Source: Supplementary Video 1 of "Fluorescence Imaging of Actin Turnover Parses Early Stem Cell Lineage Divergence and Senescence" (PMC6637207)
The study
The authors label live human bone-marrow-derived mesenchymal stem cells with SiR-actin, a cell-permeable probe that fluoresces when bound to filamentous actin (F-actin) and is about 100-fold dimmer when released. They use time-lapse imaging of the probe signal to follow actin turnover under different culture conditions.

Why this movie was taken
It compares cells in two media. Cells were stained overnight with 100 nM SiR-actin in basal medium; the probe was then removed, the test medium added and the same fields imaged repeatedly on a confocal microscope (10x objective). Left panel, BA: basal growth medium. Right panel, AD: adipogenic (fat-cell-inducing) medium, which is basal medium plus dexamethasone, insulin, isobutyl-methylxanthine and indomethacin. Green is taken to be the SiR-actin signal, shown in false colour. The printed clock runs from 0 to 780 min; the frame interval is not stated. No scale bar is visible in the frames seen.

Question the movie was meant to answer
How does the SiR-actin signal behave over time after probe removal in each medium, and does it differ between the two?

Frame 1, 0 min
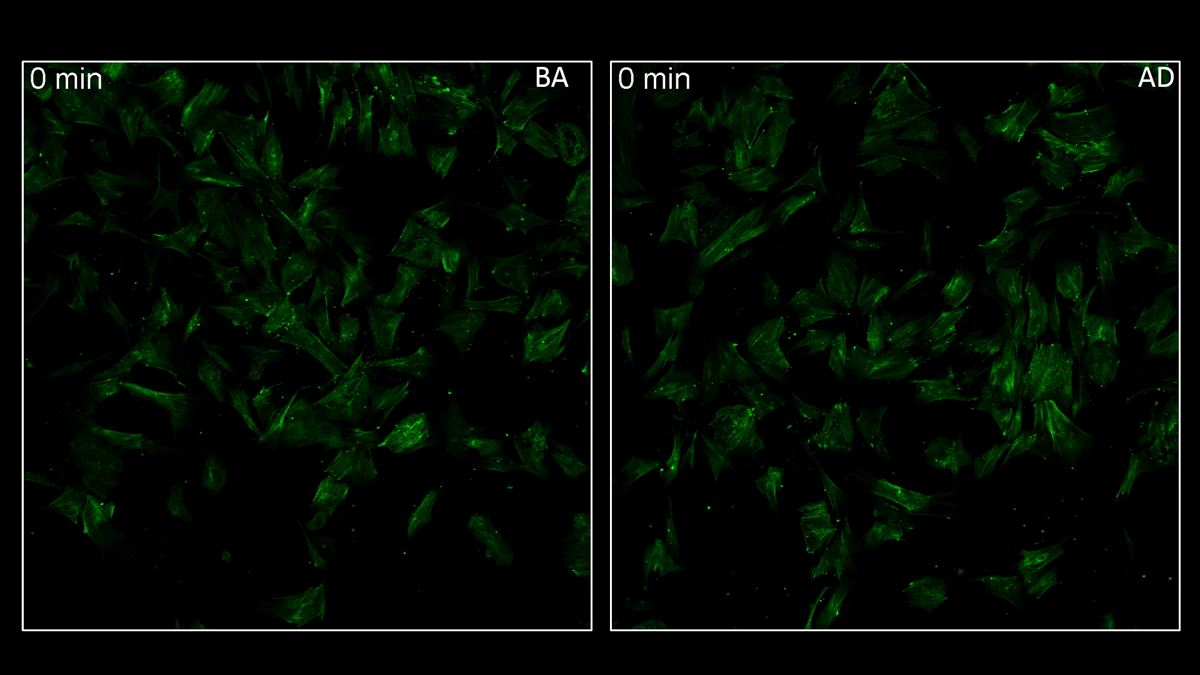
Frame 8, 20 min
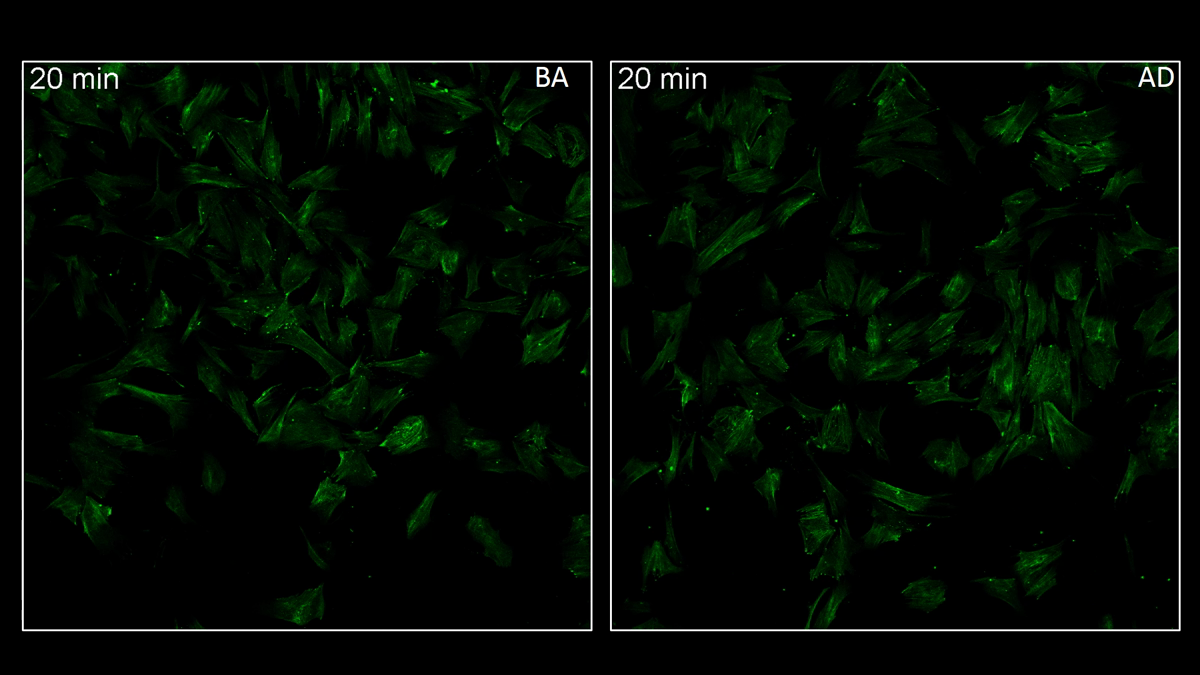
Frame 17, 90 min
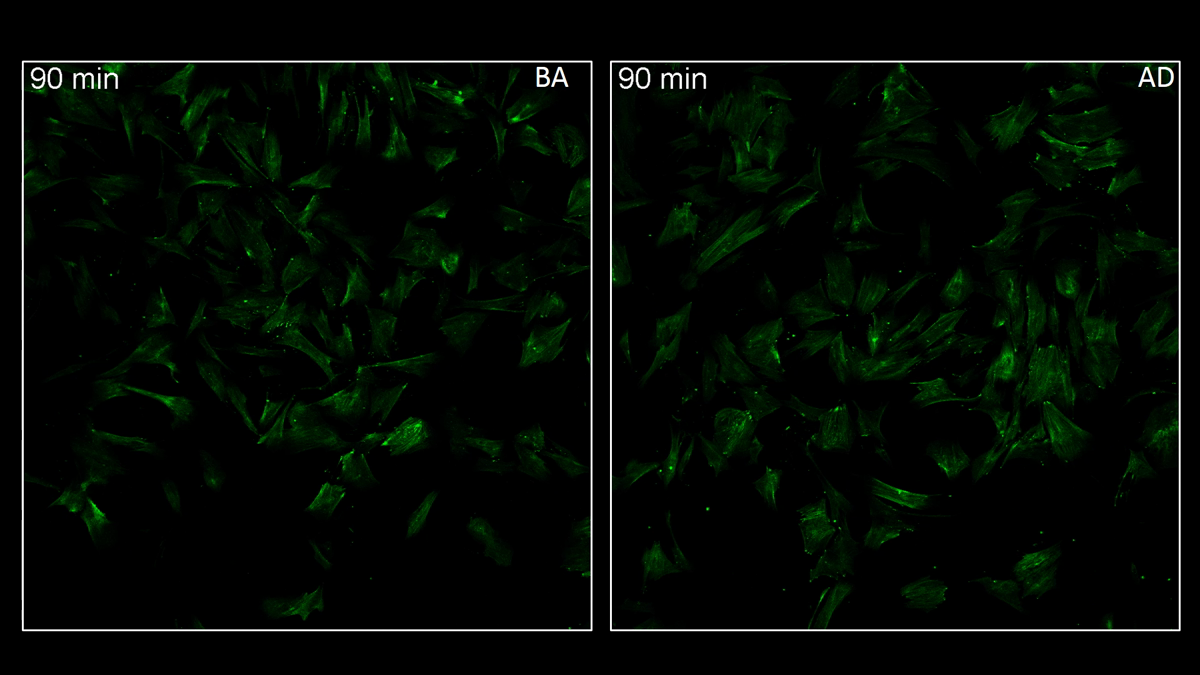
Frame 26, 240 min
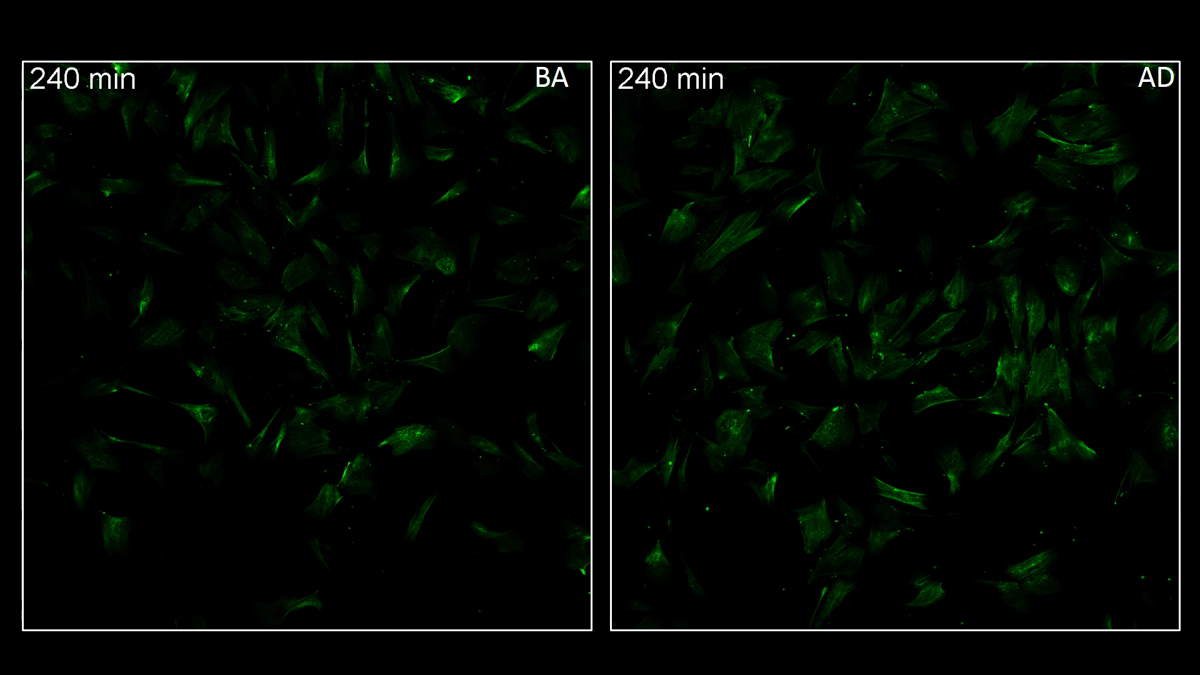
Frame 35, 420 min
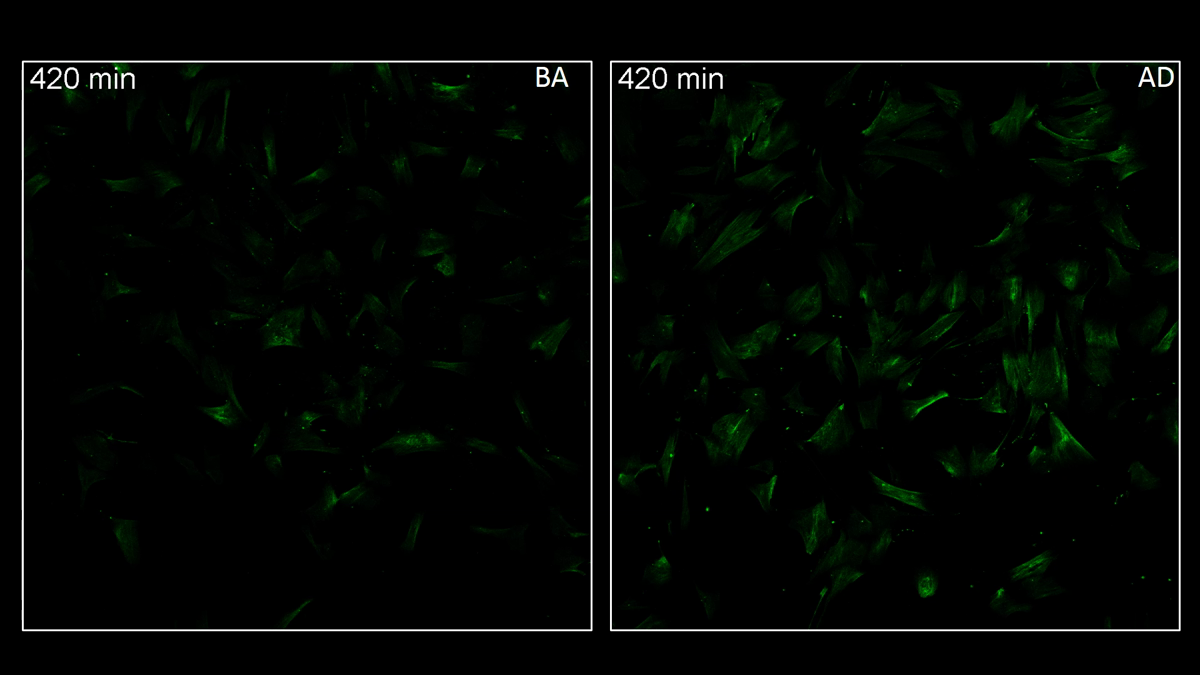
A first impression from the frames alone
Each medium loses label at nearly one slow rate, with no large fast-clearing pool, which suggests one probe-handling step limits the loss. Seen: the noted field values (basal about 73, 47, 25, 15 and 10% at 90, 240, 420, 600 and 780 min; adipogenic about 85, 71, 57, 46 and 38%) fall close to a single exponential in each medium, with half-times near 3.5 and 9 h. Established: actin in stress fibres and at the cortex usually exchanges within seconds to minutes in photobleaching recovery, and fibres, cortex and edges differ in rate. Inference: several actin pools should give a fast then slow decay measured in minutes. A single decay over hours fits better with released probe rebinding many times, so that escape from the cell sets the rate. The media would then differ mainly in probe retention (export or amount of F-actin binding sites), not in filament turnover. Stabilisation of filaments by the probe is a rival explanation. The values are display intensities from one field each.

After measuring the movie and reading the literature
Actin dye fade may reflect dye escape
In the one field of stem cells filmed per medium, an actin dye fades at nearly one slow rate, with a half-time of about 3.5 h in growth medium and about 9 h in fat-inducing medium; whether the gap comes from slower dye escape or slower actin renewal is untested here.

The cause cannot be tested in these files: there is no export measurement, tagged-actin bleaching or single-ingredient medium. What is seen is the decay.

Mesenchymal stem cells stained overnight with SiR-actin were washed and followed for 13 h, in one field per medium with 18 real time points. The first reader's numbers are right. In basal medium the signal falls as one exponential with a 3.5 h half-time. In adipogenic medium the half-time is about 9 h, but an early 5-6% goes faster. Loss per exposure could explain that part, although basal medium does not show it. Synthetic fast pools of 20% were found in both media; 10% was missed in basal medium. Clipping of dim pixels makes absolute half-times soft, yet 22 of 23 adipogenic blocks are slower than the slowest of 21 basal blocks, and the paper's n=3 curves agree.

The decay is not new: Fig 3a plots it and Fig 6 fits exponentials with a plateau. What the paper does not say is that escape from the cell may set the rate.

A single slow rate does not show this. A slow-binding probe favours long-lived filaments, so a missing fast pool is also expected if turnover limits the loss. Uptake and washout rates agree in each medium, but both readings allow that. A simulation in which recapture merges minute-scale pools, and a 2.5-fold cut in exit turns 4.2 h into 9.4 h, shows only that the idea could work.

Other evidence leans to escape. The authors state that an efflux-pump inhibitor prolonged probe retention. Stress-fibre actin renews in about 5 min. SiR-actin is known to be exported and binds at about 6 nM. Adipogenic medium contains 200 uM indomethacin, which at 10 uM blocks MRP export, while osteogenic medium, with the same dexamethasone, behaves like basal medium.

Against: the verapamil data are not shown and may include loading; the probe stays on fixed cells after medium exchange, so release may need live turnover; indomethacin spares P-gp; whole-field uptake starts 1.8-2.0-fold faster in adipogenic medium, though about 1.1-fold per cell area by a brightness-dependent measure.

I put recapture with slowed escape at about 50%, filament turnover at 25%, probe-stabilised filaments at 15% and more binding sites at 10%. Adding each ingredient alone, with an export blocker after washing, beside tagged-actin FRAP, would decide.

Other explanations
(a) Authors' reading: filament turnover limits loss, and AD slows it. About 25%. For: retention in fixed cells; 1 nM cytochalasin D slows loss slightly; late-passage cells also lose probe more slowly, read as slower turnover though pumps could differ. A missing fast pool does not count against it, because a slow-binding probe labels mainly slow sites. Against: hours against minutes; verapamil.

(b) Probe-stabilised filaments, so that dissociation is hours-long. About 15%. For: 500 nM gives more stress fibres. Against: no significant shape change at the 100 nM used; verapamil effect unexplained.

(c) More F-actin binding sites in AD (larger sink, export unchanged). About 10%. It is a form of recapture but not of slowed export. Predicts equal initial uptake slope; the two slope measures disagree.

(d) Serum in the medium as a sink: serum-free medium slows loss. AD is made from BA with its 10% serum, so this cannot by itself make the AD gap.

(e) Bleaching, display floor: can shape the early AD part and late tails, not the 2.5-fold gap, also present in the n=3 curves.

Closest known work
Nearest opened: PMC12684325 (SiR-XActin, 2025): SiR-actin needs verapamil to label U-2 OS well, has Kd 6 nM, and stays after medium exchange in fixed cells. Same: export limits SiR-actin labelling. Differs: no media comparison seen in the passages read, and no live washout half-times seen there.
PMC6637207 (source, opened): same decays and verapamil remark; reads rate as actin turnover.
PMC2063393 (opened): 10 uM indomethacin blocks MRP but not P-gp export; other dyes and cells.
PMC9639824 (opened): stress-fibre actin turnover about 5 min by FRAP; no SiR-actin.
Not opened: Gerasimaite et al. 2020, "Overcoming efflux of fluorescent probes for actin imaging in living cells", cited in PMC12684325 but not in the searchable set; PMC5762308 (abstract start only).
Left as new: only the unproven suggestion that the medium gap in this assay is probe retention, possibly through indomethacin.

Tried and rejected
Edge, interior, bright and dim pixels as actin classes: masks taken at 10 min show selection and motility effects (bright pixels rise to 1.05 before falling). At face value edges and dim pixels lost more at 10 min (BA edge 0.855, interior 0.969), which goes against one uniform rate, but AD edges then rebound (0.88 to 0.93), so it is not usable. Second pool in AD against exposure loss: not separable. IBMX as transporter inhibitor: no support found. Fit quality as evidence for recapture: rejected, one selected slow class gives the same curve. Uptake slope per cell area: brightness-dependent area, undecided. Sharpness index: rises because signal falls, so focus is not tested. Per-cell decays: not run, since cells move and touch at 10x.

